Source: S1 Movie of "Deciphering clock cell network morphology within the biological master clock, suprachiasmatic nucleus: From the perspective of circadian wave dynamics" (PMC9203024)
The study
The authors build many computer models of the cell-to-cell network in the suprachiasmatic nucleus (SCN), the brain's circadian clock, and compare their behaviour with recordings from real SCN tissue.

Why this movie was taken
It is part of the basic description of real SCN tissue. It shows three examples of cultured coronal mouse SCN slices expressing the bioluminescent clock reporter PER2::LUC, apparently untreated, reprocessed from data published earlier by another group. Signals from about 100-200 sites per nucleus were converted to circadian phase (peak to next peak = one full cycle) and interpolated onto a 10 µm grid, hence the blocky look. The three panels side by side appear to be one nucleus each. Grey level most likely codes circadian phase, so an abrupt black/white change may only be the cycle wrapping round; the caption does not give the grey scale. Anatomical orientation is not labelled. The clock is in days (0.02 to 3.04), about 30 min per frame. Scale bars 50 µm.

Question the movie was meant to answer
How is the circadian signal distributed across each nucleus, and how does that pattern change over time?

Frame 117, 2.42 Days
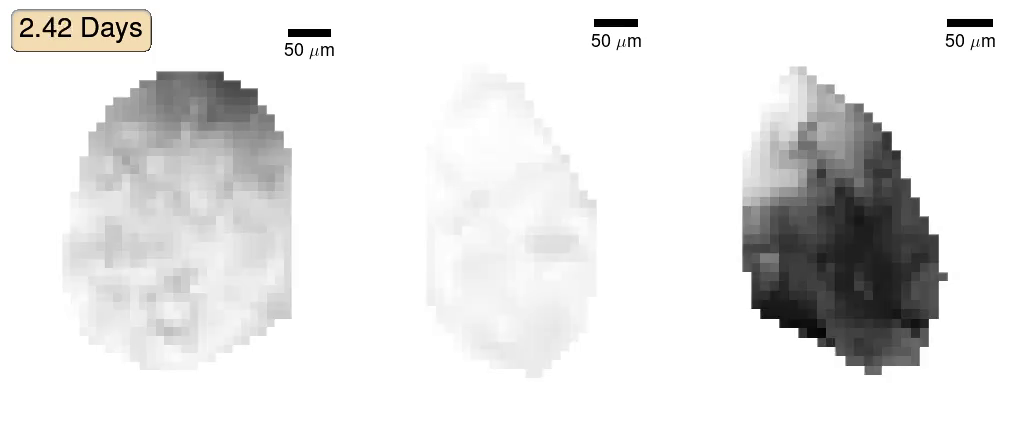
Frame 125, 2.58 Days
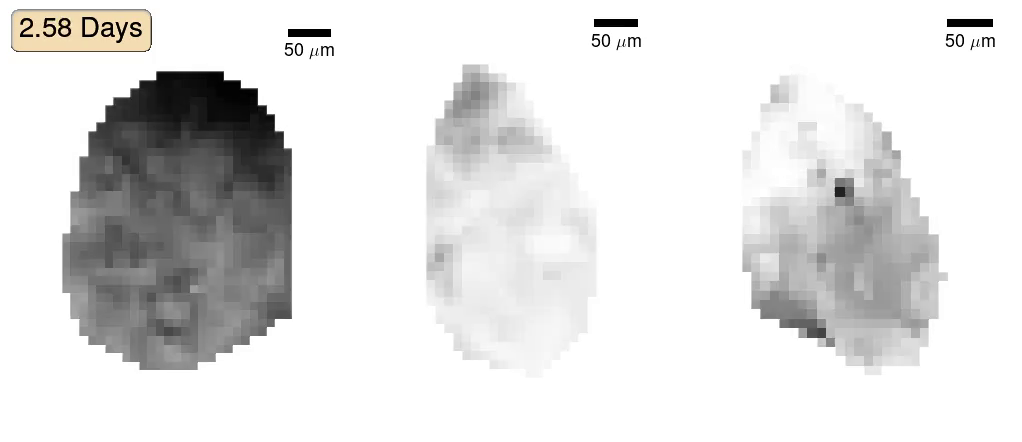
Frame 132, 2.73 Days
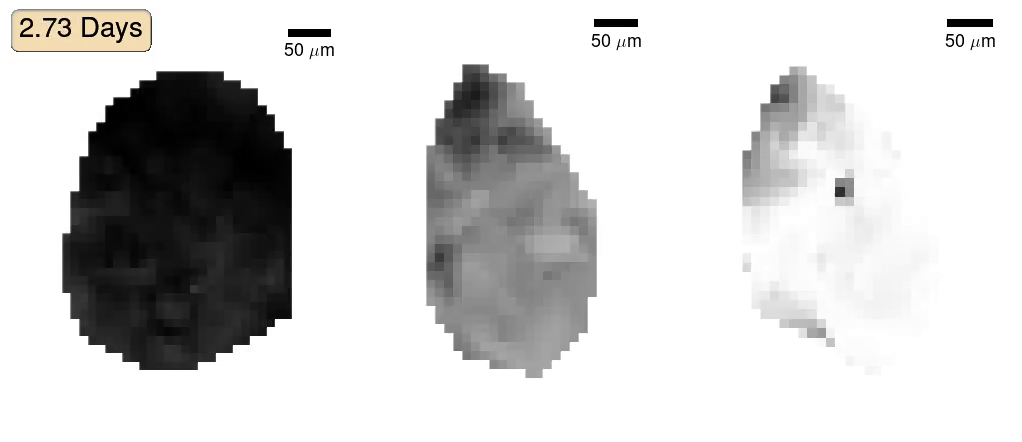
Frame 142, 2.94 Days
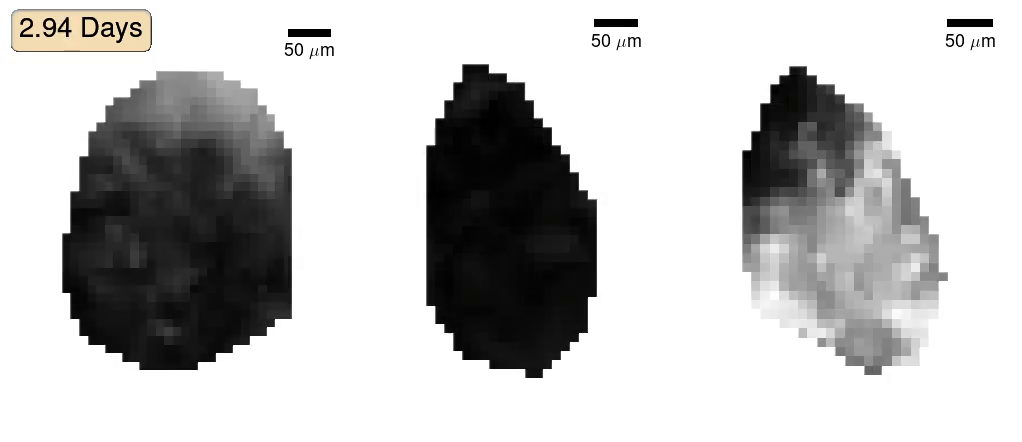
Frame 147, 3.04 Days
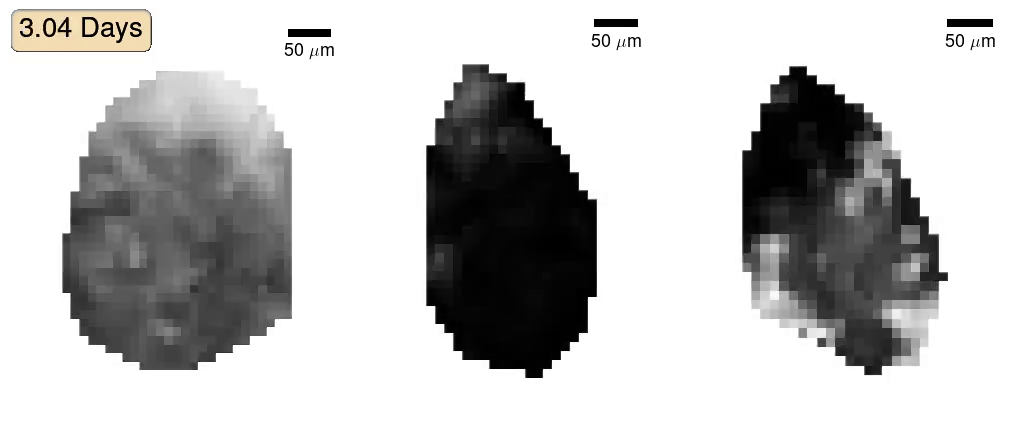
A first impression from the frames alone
Late in the recording, several patches stay pale while the leading pole is black, and late peaks alone may not explain it. Frames: most of the nucleus is near-white by about 2.73-2.77. At 3.04 the pole is black and most of the bulk dark grey, yet several patches are still near-white. Some, including a spot on the lower flank that was paler than its neighbours at 2.42-2.52, did not look late before this peak. Inference: a site that lightens no later than its neighbours but darkens much later has a slow drawn phase after its peak, meaning a long interval to its next scored peak. This resembles the single slow site but covers more tissue. It could be a real lengthening of the cycle, local loss of rhythm, or missed peaks near the end of the data. The notes read these patches mainly as ordinary laggards.

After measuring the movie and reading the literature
Late pale patches probably come from peak scoring
In one of three clock nuclei, patches that stay pale at the end really are drawn with a slow phase, but most of the same nucleus is drawn too fast at that moment, heading for nearly one shared time just after the film ends, so peak scoring near a boundary or disturbance is a likelier cause than a local change of the daily rhythm, though the raw light traces that would settle it were not available.

The tests that would settle the cause could not be run: the movie gives phase, not light, and neither the raw traces nor the original data paper could be read. What follows separates what is drawn from why.

Each site is painted by a rule: two successive brightness peaks bound a cycle, with phase linear between them. The rate of darkening after a peak therefore shows when the next peak was scored, even beyond the film. I checked this: projecting nucleus 3's second cycle predicts its actual third peaks to about one frame (median error +0.9, rho 0.97).

The first reader saw correctly. In nucleus 3, 51 of 450 well-fitted cells have an implied next interval over 30 h, against 5 of 471 one cycle earlier, 0 of 426 in nucleus 2 and 0 of 616 in nucleus 1. In the lower nucleus, 33 of 38 slow cells had not peaked late; four, on the flank, had. Cells are interpolated from far fewer sites, so these counts describe area rather than independent neurons.

The missed half is that the background is also odd. Of 308 cells peaking after frame 131, 204 have implied intervals under 21 h, and none of the controls do. Later peaks get shorter intervals (slope -0.61 over all well-fitted cells; controls +0.11 to +0.21), so most of the nucleus heads for roughly frame 168-174. With 24 h cycles, bulk and patches would be similar greys at the last frame (about 110 and 92), not 55 and 167.

A common starting phase is visible in the same movie: every cell of nuclei 2 and 3 is white at frame 1 and runs a short first cycle, and 411 of 618 cells of nucleus 1 run a 'cycle' within about 3 h.

My inference, about 65%, is that most sites received an early scored maximum near day 3.5, from a segment boundary or a shared disturbance, while patch sites did not and were stretched to a later one. Several measurements limit this. Convergence is incomplete. Patches project past the common time and to no single value. S3's last cycle shows no compression (slope 0.91), so a forced peak at every record end is not established. A real early peak in most sites after handling, or real loss of rhythm in the patches, remains possible.

The source paper's Fig 1 and S1 Text, and the passages read, do not report this; S1 Fig was not supplied. Of the papers opened, Fukuda 2011 (PMC3162606) is the nearest independent method, without this effect in the passages read. What remains is a caution, for one nucleus of three: its last ten or so hours should not be used to infer local cycle length.

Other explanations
1. A real shared disturbance near day 3.5 (medium or drug) that truly advanced most sites' peak, patches not responding (about 12%): fits the convergence; needs treatment times.
2. Local loss of rhythm or low amplitude in the patches, as true biology (about 10%): fits 13 cells with near-double or longer intervals; does not explain 204 fast cells; amplitude not visible.
3. Real local cycle lengthening (about 5%): needs 30-56 h cycles of sudden onset after ordinary intervals; does not explain the fast bulk.
4. Ordinary lateness alone (about 3%): against it, 33 of 38 slow cells in the lower nucleus are not late; it contributes on the lower flank edge.
5. Something else, including interpolation or compression (about 5%): smooth patch edges are expected from interpolation, but it cannot create the slow phase.

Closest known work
Nearest opened: PMC9203024 itself, same data and same peak-to-peak rule; it does not mention slow patches or premature convergence in the passages read.
PMC3162606, Fukuda 2011 (passages opened): peaks of smoothed bioluminescence in rat SCN slices and phase fluctuations in the wave; no skipped-peak or boundary effect in the passages read.
PMC6170461 (passages opened): medium exchange can shift reporter rhythms in mouse SCN slices, and TTX lengthens period; supports the possibility of rival 1, different reporters, no patches.
PMC11918361 (passages opened): SCN-wide phase model; not this effect.
Abel et al. 2016, data source: could not be opened.
Left as new: only a caution about how this movie's last hours are drawn.

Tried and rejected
My first statement of convergence used only cells projected before frame 174, which is circular; repeated on all well-fitted cells it holds, but weaker (-0.61). Early limb fits gave false long tails and negative slopes in nuclei 1 and 2; the two-rate fit removes them. I had read S3's white ending as support for a forced end; the crossing-time test came out against it. A hard end for all sites was rejected because patches project beyond it. Literature searches found no report of this effect.

